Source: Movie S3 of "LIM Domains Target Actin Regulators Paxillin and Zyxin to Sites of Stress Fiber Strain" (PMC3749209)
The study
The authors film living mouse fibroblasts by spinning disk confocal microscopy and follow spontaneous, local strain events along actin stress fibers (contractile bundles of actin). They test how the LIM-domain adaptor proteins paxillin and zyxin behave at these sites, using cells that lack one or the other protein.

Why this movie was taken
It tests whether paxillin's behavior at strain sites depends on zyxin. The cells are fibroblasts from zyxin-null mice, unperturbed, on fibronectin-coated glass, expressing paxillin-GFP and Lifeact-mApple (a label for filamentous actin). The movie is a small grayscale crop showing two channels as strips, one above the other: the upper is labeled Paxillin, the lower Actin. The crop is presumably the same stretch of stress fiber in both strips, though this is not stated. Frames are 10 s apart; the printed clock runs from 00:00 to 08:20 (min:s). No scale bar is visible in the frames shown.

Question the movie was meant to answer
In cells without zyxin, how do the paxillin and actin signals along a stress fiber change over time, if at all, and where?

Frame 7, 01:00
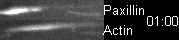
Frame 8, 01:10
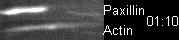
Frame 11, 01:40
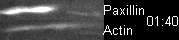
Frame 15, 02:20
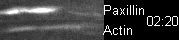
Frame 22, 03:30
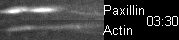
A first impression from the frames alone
The end of the strain site that gained paxillin first also loses it first. Paxillin first appears next to the plaque at 01:00, and the segment then extends only inward until about 01:50. From 02:00 the adhesion-facing end thins and later recedes while the inner end holds. The site thus seems to fill and empty in the same direction. Beyond the earlier idea that actin near the anchor is less strained, this could mean that the strain zone travelled inward, or that each position has its own binding lifetime. These readings predict different kinetics. Drift of the bound segment with the fiber is a third possibility.

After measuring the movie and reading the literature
First-in, first-out paxillin: sliding or local loss unresolved
In one stretched actin cable the side that gained the repair protein paxillin first also dimmed first, but slow inward sliding of the cable explains this about as well as a true difference in how long paxillin stays, and this movie cannot decide between them.

The test that would settle this came out undecided. When the patch is allowed to slide inward with the fiber and fade at one rate, it fits about as well as a patch that stays still and fades at different rates along its length; the still, graded version is marginally better in the core (RMS 7.77 against 7.92). Synthetic patches confirm that the models mimic each other closely. I therefore withdraw a stronger claim for motion based on a check.

What is seen is clear, in one strain site. When a stress fiber gives way locally, its actin thins and stretches and paxillin binds there. At fixed image positions paxillin's half-rise runs inward over about 24 s and its half-loss over about 230 s. Clipped pixels do not create this: rows that never clip show the same order. Time from gain to half-loss triples along the patch, so one constant lifetime or offset is not supported in image coordinates.

The wording 'the inner end holds' needs correcting. Both ends move inward by 7-9 pixels at near-constant width, and places further inward gain paxillin late. That favours fiber displacement, as does the need for fewer parameters, and I put it at about 55% as the main cause. Against it, the brightest point hardly moves, the nearest actin edge moves less than the paxillin edge, the actin landmarks are faint and must be scaled to 0.60, and texture tracking is inconsistent. True early loss near the anchor is about 35%: actin is denser there, but a flaring and fading adhesion overlaps that end, and loss time does not follow actin density (rho -0.27).

Filling is also mixed: paxillin's front outruns an actin contour, so some inward recruitment is possible.

Other movies give little support. Of three further paxillin movies measured, ordered gain appears in two (S9, S1), ordered gain with ordered loss in one, noisily (S9 full-length paxillin, not its LIM-only partner), and neither in S5. In S9, the only movie with clear moving stripes, the order of gain persists in stretched coordinates but loss is not consistently ordered. Fig S1B shows, by eye, a band near the adhesion that stays visible.

The paper displays the receding edge in Fig 2A but averages it away in Fig 2B and does not discuss it. I claim nothing beyond this one site, and no mechanism. Marks inside the patch and unclipped data are needed.

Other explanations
1. True local difference in paxillin loss (for example denser, less strained actin near the anchor): about 35% as main cause. For: static graded fit is marginally best in the core; adhesion-facing edge moves 8.6 px while the adjacent actin edge moves about 2.4 px after frame 20; after free-translation correction x=28-31 still reach half-loss at frames 23-27 against 27-36 elsewhere; actin there is denser (73-83 vs about 40). Against: plaque paxillin overlaps x<30 and itself flares and fades by about frame 15; t50 does not follow actin density overall (rho -0.27); in the wider window the fitted decay gradient is small in benefit and opposite in sign; it does not give the late inner gain.
2. Travelling strain zone: about 7%. For: paxillin front advances about 13 px in frames 6-9 while an actin contour moves about 5 px, though that contour is fading; late gain further inward. Against: no constant onset-loss offset.
3. Same fixed lifetime everywhere: under 3%; duration triples in image coordinates.
4. Clipping or bleaching: rejected as cause. Order persists in unclipped rows; bleaching should not depend on position (inference), and the plaque re-brightens.

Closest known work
Nearest: PMC3749209 (source, read in full): same event, elongation and dissipation shown in Fig 2A; order along the site not analysed. What is left as new is only the position-by-position timing in one site.
PMC3711034 (passages opened): paxillin transiently gathers at AFM-damaged fibers that thin and elongate; site-level kinetics, no order along the site in passages read.
PMC11118565 (preprint, passages opened): classifies where actin recovers along zyxin-marked strain sites (evenly, centre, one end and centre, both ends) and excludes drifting reconstituted sites from intensity analysis; concerns actin recovery, not paxillin loss.
PMC5477492 (passages opened): fibers translate nearly rigidly with discrete extension sites and zyxin-null fibers are fluid-like. Makes lasting displacement plausible; does not time paxillin loss by position.

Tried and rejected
Constant onset-loss offset: not met. Clipping as cause: rejected. My own first claim that fiducial-prescribed motion was decisive: withdrawn after adding a flexible static graded model and synthetic controls. Unscaled actin landmarks: fit badly (RMS 10.84). Texture tracking in the main movie: inconsistent, not used. First S9 mapping in a check followed a stationary stripe and is discarded; redone in a check, where the front stays 12-14 px behind a moving stripe (frames 8-29), yet in stretched coordinates inner positions still start later (frames 7 to 17-20 for PaxLO, 6 to 20 for paxillin), so uniform stretch does not explain S9 filling; loss order there is inconsistent.

